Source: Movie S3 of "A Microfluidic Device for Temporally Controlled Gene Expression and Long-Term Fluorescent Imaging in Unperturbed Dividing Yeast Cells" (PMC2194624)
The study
The authors build a flow cell that holds budding yeast (Saccharomyces cerevisiae) in a flat layer between a PDMS-coated coverslip and a dialysis membrane, so that media can be switched while single cells are filmed, and test it for controlling gene expression and the cell cycle.

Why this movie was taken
It is the G1/S trigger experiment. The cells are cln1 cln2 cln3 MET3pr-CLN2: they depend on CLN2 from a promoter that methionine represses. They are kept in 1xMet medium and given 20 min pulses without methionine, each followed by 110 min in 1xMet. Phase contrast (grey) is overlaid with fluorescence: Whi5-GFP (apparently green), a G1/S repressor that can be nuclear or spread through the cell, and Cdc10-YFP (apparently yellow), a bud neck marker. Orange blocks on the bottom time bar appear to be the pulses. One frame every 3 min, 32°C; clock printed, 3 to 666 min. Scale bar length not stated.

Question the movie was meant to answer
How do Whi5 location, budding and division in each cell relate in time to the CLN2 pulses, and how do cells of the colony compare with one another?

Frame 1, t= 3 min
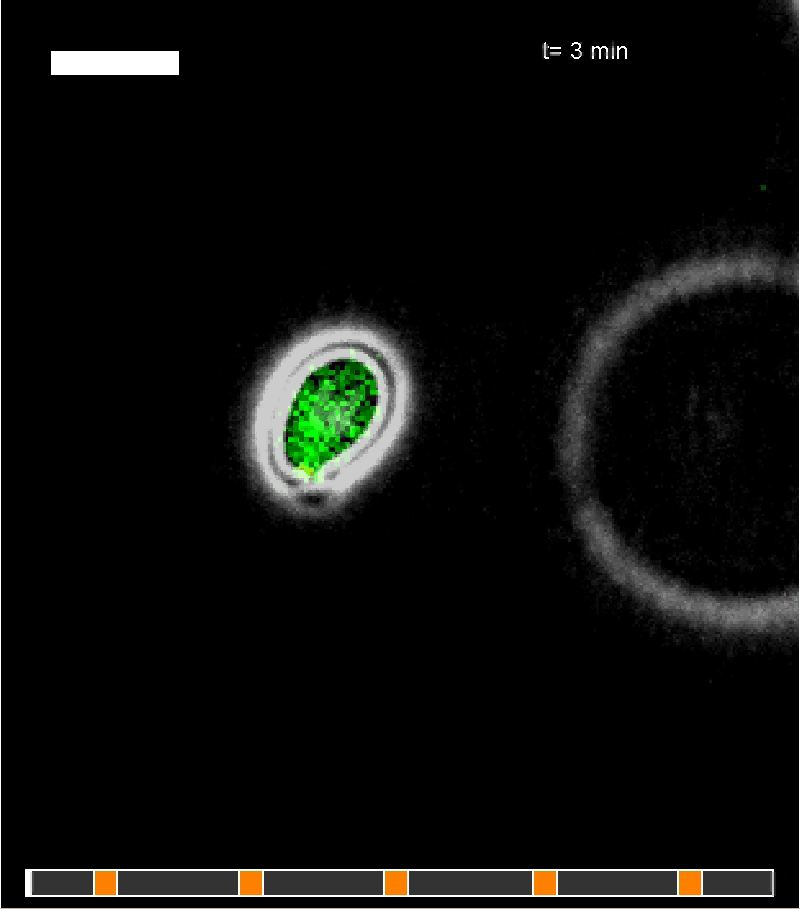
A budding yeast cell commits to division at Start. In early G1, the repressor Whi5 sits in the nucleus and holds the transcription factor SBF inactive. G1 cyclins bound to Cdk1 phosphorylate Whi5, driving it out of the nucleus, and SBF then switches on the G1/S genes, leading to budding and DNA replication. Septins, including Cdc10, assemble at the bud site and stay at the neck until division. Whi5 normally re-enters the nucleus as the cell leaves mitosis.

This strain lacks its own CLN1, CLN2 and CLN3, so in methionine its cells should finish the cycle under way and then wait in G1, growing but unbudded. Each methionine-free pulse should supply a burst of Cln2, testing whether it can release waiting cells together.

The founder cell appears to have passed Start already. Whi5-GFP is spread through its interior without a distinct nuclear spot, and a small Cdc10-YFP patch marks one pole, where a small bud appears to be emerging. The time bar puts the first pulse at about 60 min, so this commitment cannot come from it; Cln2 made before filming, probably in medium lacking methionine, is the likely source. The noisy signal makes the Whi5 reading less certain than the septin patch.

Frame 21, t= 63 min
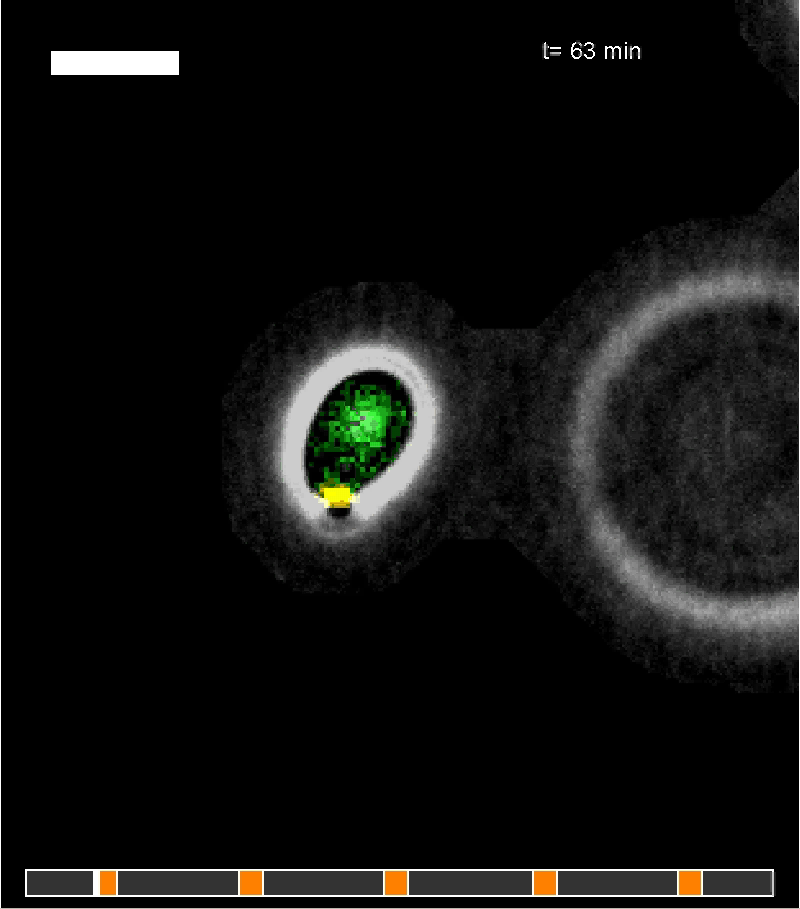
The founder cell holds a mature bud neck but its bud is arrested: it has passed Start, yet the budded part of its cycle barely advances for an hour. Cdc10-YFP, a faint patch in the first frame, is already a strong compact band by 6 min and keeps that place and strength through 63 min, apart from a brief dip at 9 min that is probably focus. A septin band usually matures more gradually, so the band was probably there all along and poorly focused at first. The bud beyond it shows no sustained growth from about 9 to 60 min, when a well-growing cell at 32°C would usually have a much larger one. The cell may be recovering from loading or from the change of medium, or may be short of the Cln-Cdk1 activity that favours polarised growth; the movie cannot separate these.

The Whi5-GFP channel becomes brightest over the cell centre, most clearly at 63 min, but the glow is diffuse and overlies the phase-light vacuole. It is probably vacuolar fluorescence or the thickest part of the cell, not Whi5 returning to the nucleus. The first pulse is only just starting, so its Cln2 cannot explain these changes.

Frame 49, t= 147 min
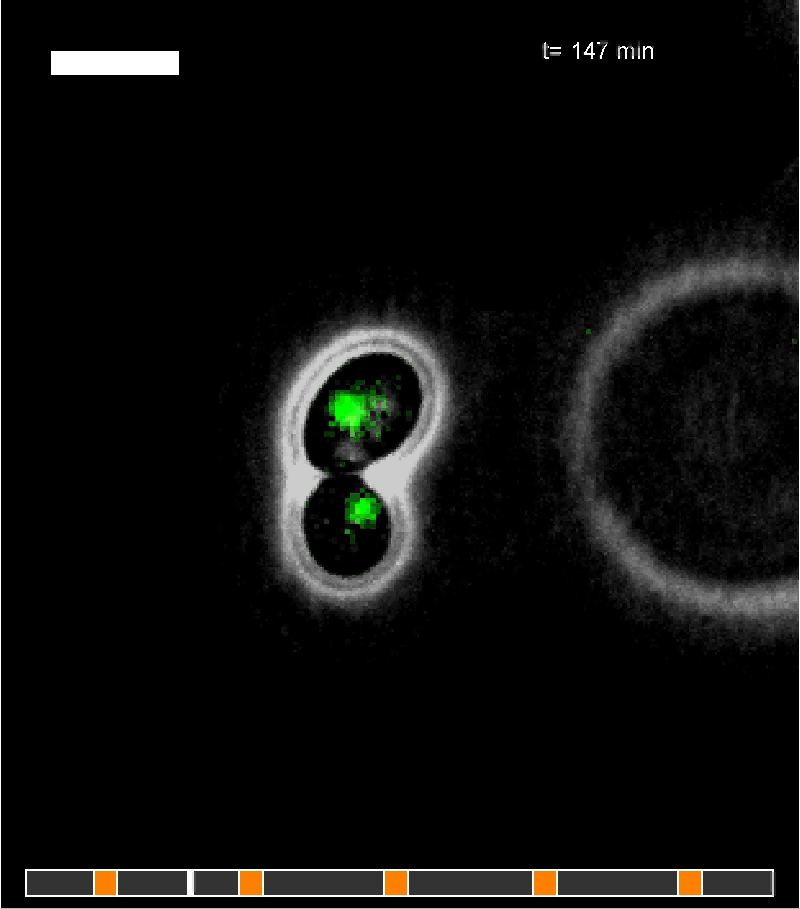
The founder cell has completed mitosis, and mother and daughter are now both held in G1. The stalled bud starts to enlarge between 63 and 66 min, just after the first pulse begins, more than doubles in area by 72 min and reaches near-final size by 105 min, with Cdc10 still at the neck. The pulse did not trigger this Start, since the cell was already budded. It may have restarted bud growth, but the response comes sooner than Cln2 is likely to build up, so a more direct effect of the new medium or coincidence is possible.

At 111 min Whi5 gathers in one compact spot in each cell, presumably its nucleus and beside the vacuole in the mother, while the septin band is still strong. By 114 min the band has shrunk to about a quarter, and by 120 min it is gone. This order fits mitotic exit: Cdk1 activity falls, Whi5 is dephosphorylated and re-imported, and the septin ring then comes apart around cytokinesis. The two cells remain pressed together.

Cln2 is short-lived, so little should remain. Both cells keep Whi5 nuclear and unbudded through 147 min, as expected without G1 cyclin; only the next pulse, near 190 min, can test whether they need it.

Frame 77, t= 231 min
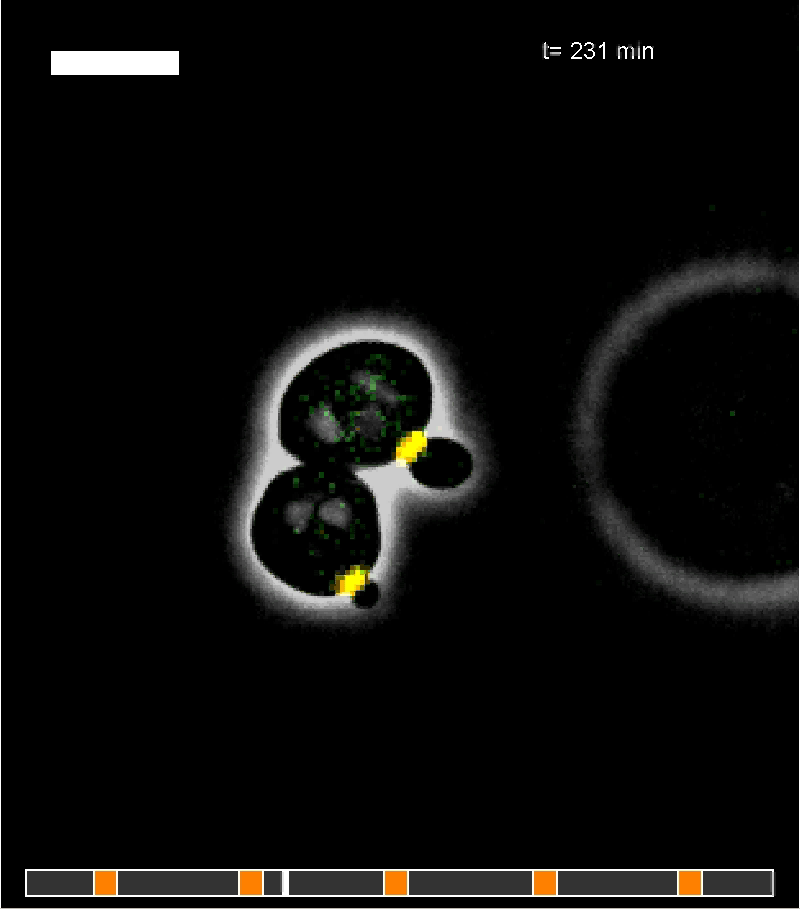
The pulse has released both waiting cells from G1, the first clear evidence here that Start depends on supplied Cln2. Whi5 stays concentrated in both nuclei through 204 min while the cells, the daughter especially, enlarge without budding: growth alone did not carry them through Start. The pulse begins near 190 min. The mother loses most of her nuclear Whi5 by 207 min, when her daughter's spot is still strong; the daughter's weakens at 210 and is dispersed by 213 min. This lag of about 17-23 min probably reflects MET3 transcription and Cln2 build-up before Cln2-Cdk1 phosphorylates enough Whi5 for export. The fainter signal probably reflects dilution through the cytoplasm, though some loss of Whi5 is possible.

Cdc10 appears as specks in the mother at 210 min and as a patch by 213 min, with a tiny bud at 216. The daughter gains a faint septin patch at 219 min and a bud only by 231 min, when the mother's is much larger. Both respond to the same pulse, but the daughter is later at each step: by a few minutes in Whi5 export, about 6 min in septin assembly and up to 15 min in budding. Her smaller size may limit Cln2 or the later steps; missing CLN3 cannot distinguish her from her mother, as both lack it.

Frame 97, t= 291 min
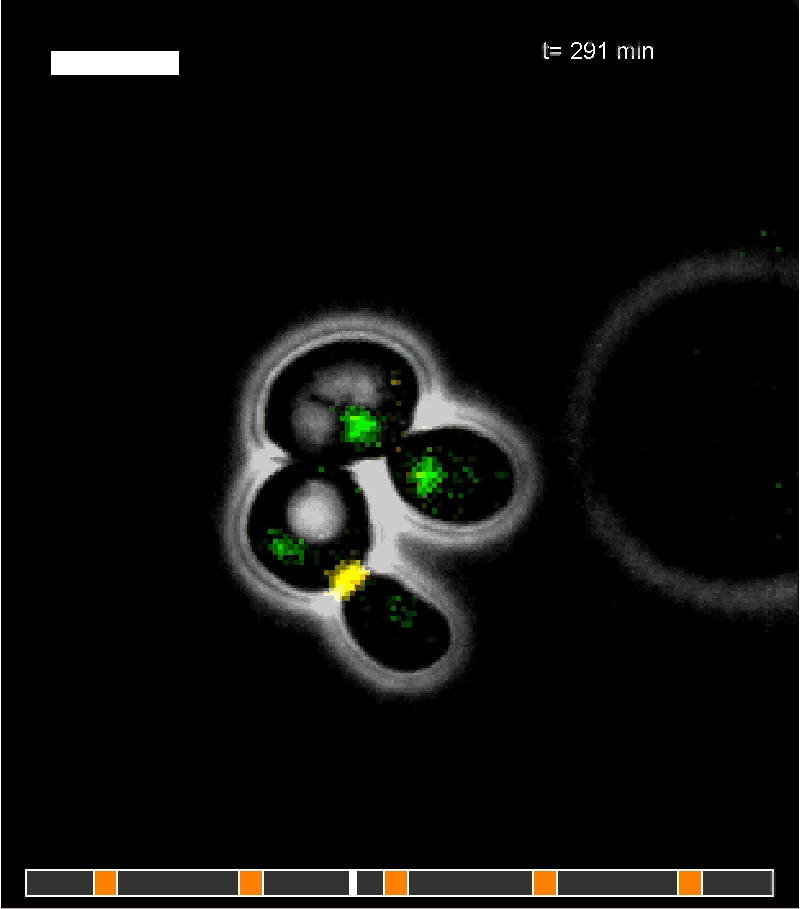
The two pairs are finishing the cycle that the pulse started, long after methionine returned near 211 min. Cln2 is therefore needed to pass Start but apparently not to complete the rest, which in yeast is driven by B-type cyclins with Cdk1. Both buds enlarge while Cdc10 holds at the necks and Whi5 stays dispersed.

The mother and her bud leave mitosis first. Whi5 is dispersed at 264 min and compact in both at 267 min, presumably in their nuclei, with the septin band still strong; by 270 min only a trace of the band remains. The original daughter follows at 291 min, with weaker Whi5 spots in her and her bud and Cdc10 still strong at their neck. Whi5 return thus precedes septin loss by a few minutes, suggesting that she has been caught just after Cdk1 activity fell and before the septin ring disassembles.

Her exit lags her mother's by about 24 min. She trailed by only a few minutes at Whi5 export and about 6 min at septin assembly, and by up to 15 min at budding, so her delay built up through the cycle and did not all arise at Start. The pulse starts cycles together but does not erase differences between cells. The next pulse, near 320 min, should find four cells with nuclear Whi5.

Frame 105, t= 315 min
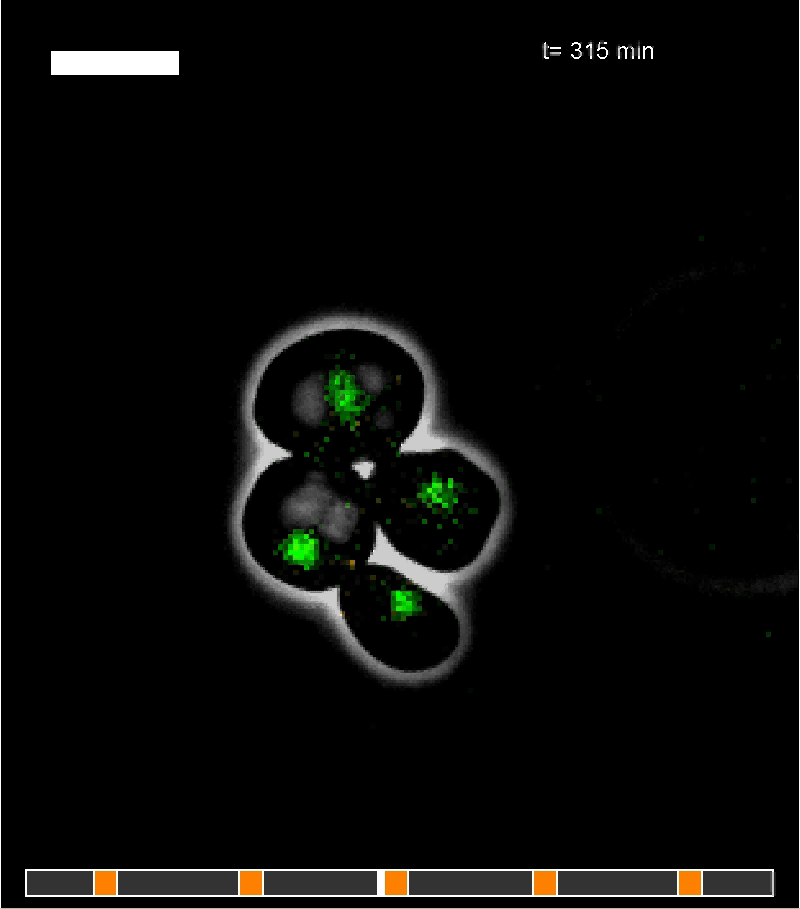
The colony has completed the cycle started by the second pulse, and all four cells now sit in G1 with no new buds. The original daughter supplies the last step: Cdc10 at her neck drops from a strong band at 291 min to a thin remnant at 294 min and traces by 300 min, while Whi5 brightens in her and her bud. This confirms that Whi5 returns a few minutes before the septin ring is lost, as expected if falling Cdk1 activity permits both re-import and ring disassembly.

Between 306 and 312 min the mother's new daughter abruptly swings toward the older daughter. Enzymes digesting the septum have probably loosened her attachment, although crowding could also push her.

The older daughter's large vacuole becomes lobed, perhaps through fission or a response to changing conditions. Whi5 in the mother looks broader and weaker at 315 min, but the pulse has not quite begun, so this is not evidence of Cln2-driven export and may reflect focus. The coming pulse meets four G1 cells of different sizes and G1 ages.

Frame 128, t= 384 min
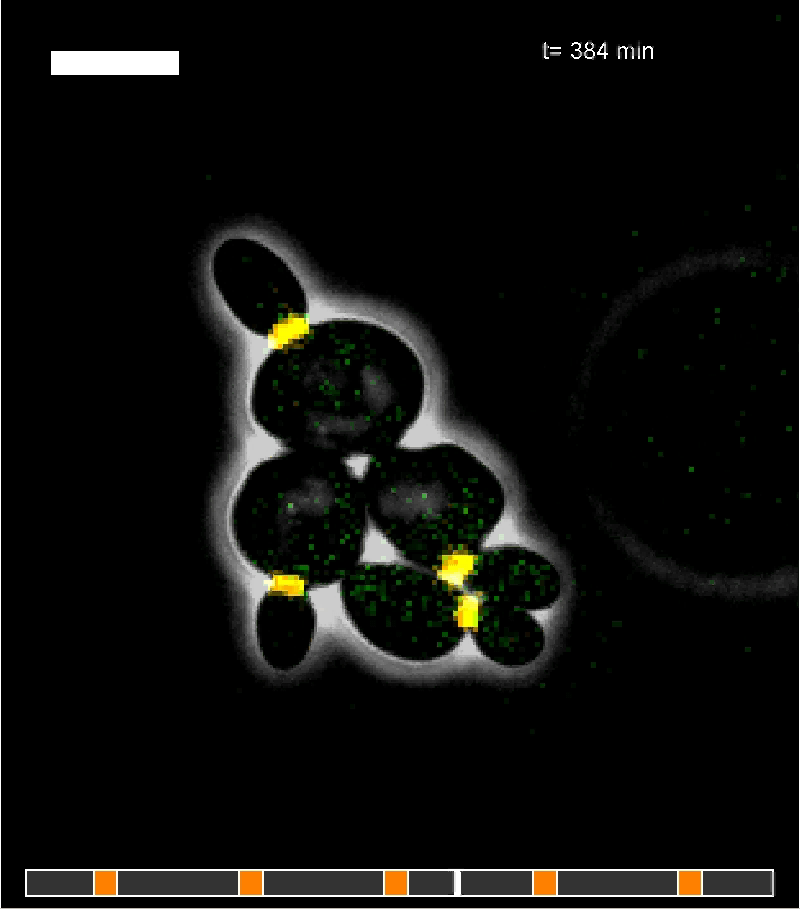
The third pulse has released all four waiting cells into the cycle, so Cln2 is again acting as the shared trigger. Whi5 remains nuclear in every cell at 327 and 339 min, although weaker in the mother and her new daughter by 339. At 342 min the mother and both newest daughters have dispersed it, while the older daughter still holds a bright nuclear spot; hers fades at 345 and is gone by 348 min. The lag of about 23-29 min is similar to or slightly longer than that of the second pulse. The mother's stronger Whi5 spot at 327 min supports focus as the cause of its earlier fading.

By 351 min Cdc10 marks bud sites in the mother and both newest daughters, but not the older daughter; hers appears by 357-360 min, when the others already have small buds. Her delay therefore begins at Whi5 export and carries on into septin assembly. She is larger and older than the newest daughters, so small size, my earlier suggestion, no longer explains lateness well. Her stronger nuclear Whi5 before the release hints at more repressor to overcome, though brightness also depends on focus.

At 384 min all four buds are growing, with Cdc10 at the necks and Whi5 dispersed; none has left mitosis. The mother's elongated bud suggests polarised tip growth.

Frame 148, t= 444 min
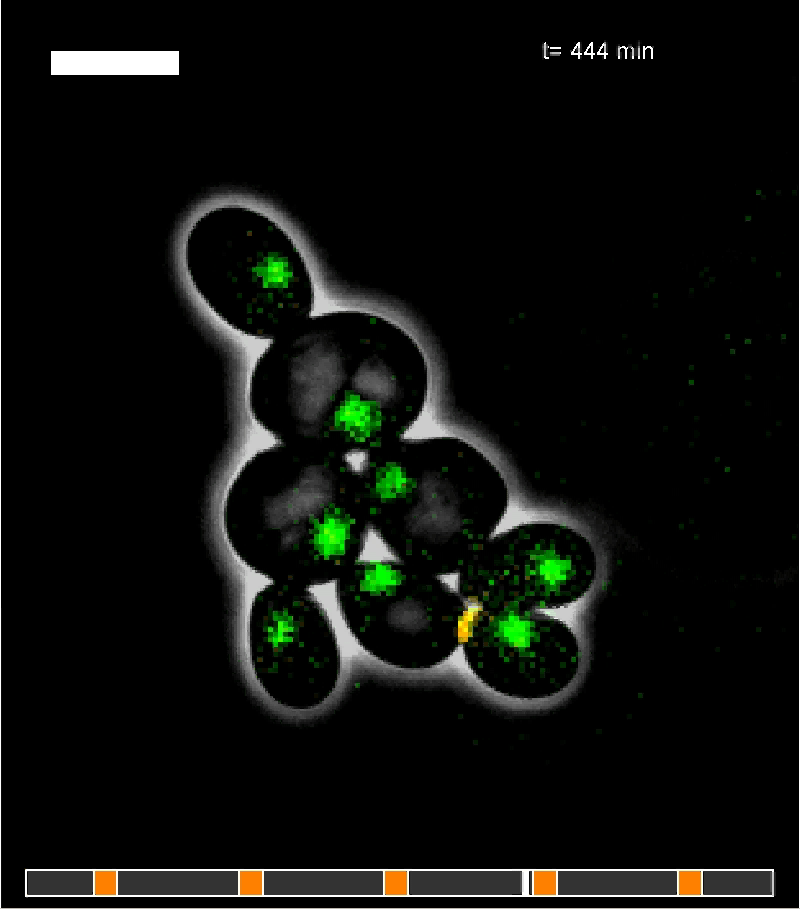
All four mother-bud pairs have now left mitosis, doubling the colony to eight cells, all with nuclear Whi5, just before the fourth pulse. Exit was less synchronous than Start. Two pairs, the older daughter with her bud and one newest daughter with hers, regain nuclear Whi5 at about 408 min, with Cdc10 still at their necks, and lose the septin band or keep only a trace by 414 min. The mother and her bud begin gathering Whi5 at 423 min with the septin band still strong, then lose most of it by 426 min and the rest by about 435. The remaining newest daughter and her bud hold Whi5 dispersed until 438 min; it gathers at 441, and by 444 min both nuclei are bright and only a thin Cdc10 band remains.

The older daughter budded last yet exited among the first, while the mother, among the first to bud, left mitosis about 15 min after her. Exit order does not simply repeat delay at Start. The length of the budded phase evidently varies too, perhaps through bud growth or mitotic timing. The coming pulse will meet cells anywhere from about 40 to 10 min into G1.

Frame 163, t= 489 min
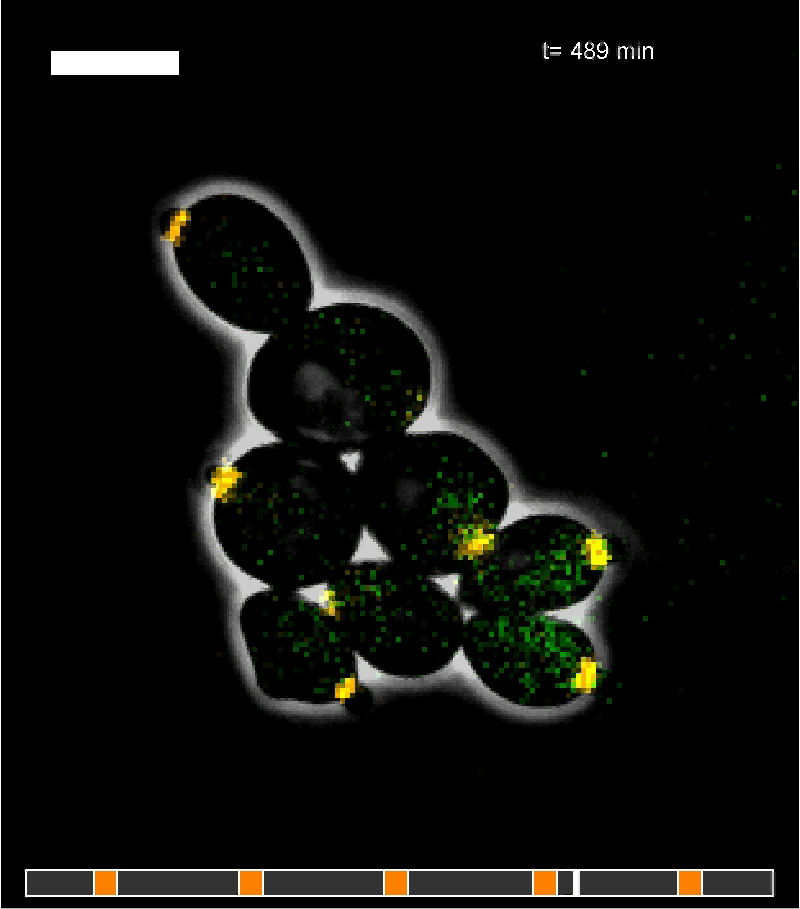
The fourth pulse has released the whole colony from G1, so one brief supply of Cln2 can start eight cells of different sizes and G1 ages. All eight hold Whi5 in the nucleus through 465 min, well after the pulse began near 452 min. The angular cell, the older daughter's newest daughter, starts to lose it at 468 min. By 474 min Whi5 has dispersed in about half, with weakened spots persisting in the others; by 480 min no clear nuclear spot is left.

Cdc10 appears first in the angular cell and one small cell far from the oval daughter at 477 min and marks seven cells by 483 min. Tiny buds are clear on several of these by 489 min, but not on two cells hemmed in by neighbours. The large vacuolated cell beside the oval daughter, the founder, lags with only faint septin specks by 489 min.

The two cells of the last pair to divide now differ: the former bud is among the first to export Whi5, at about 471 min, while her mother keeps a clear spot at 474. Equal time since division therefore does not give equal timing. Cln2 output, Whi5 amount or bud-site assembly may vary.

Before export, between 444 and 447 min, the angular cell also swung against a neighbour, probably as its septum loosened.

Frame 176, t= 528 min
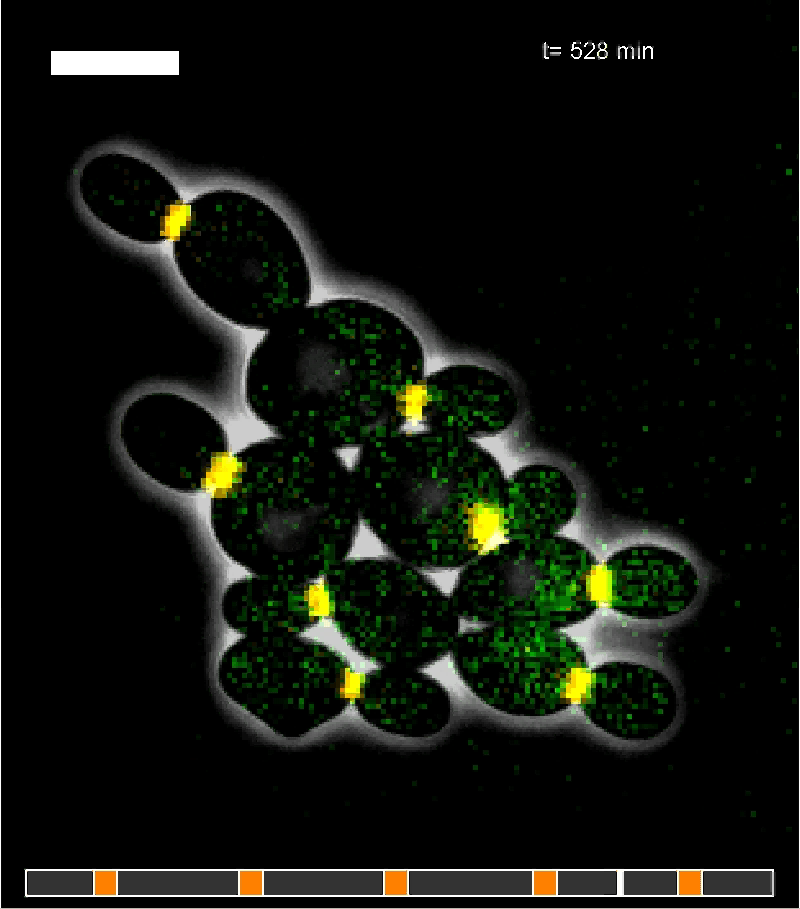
The fourth pulse has now started all eight cells: the large vacuolated laggard gathers a clear Cdc10 patch by 495 min and a tiny bud by 501 min, over 10 min behind the leaders. She completes this step after methionine returned, so her earlier Whi5 export had probably already committed her to Start.

The two cells hemmed in by their neighbours show buds only between about 507 and 516 min, although Cdc10 marked their sites well before. Their buds may have been hidden, growing out of plane, or slowed by crowding. The lower one wedges between its neighbours, probably pushing the angular cell aside.

By 528 min, compact Cdc10 bands hold all eight necks and Whi5 stays dispersed, so none has left mitosis. Whi5 looks brightest in the two small cells farthest from the oval daughter, but the empty medium is also brighter toward that side of the colony, so uneven background probably contributes and a higher concentration is uncertain.

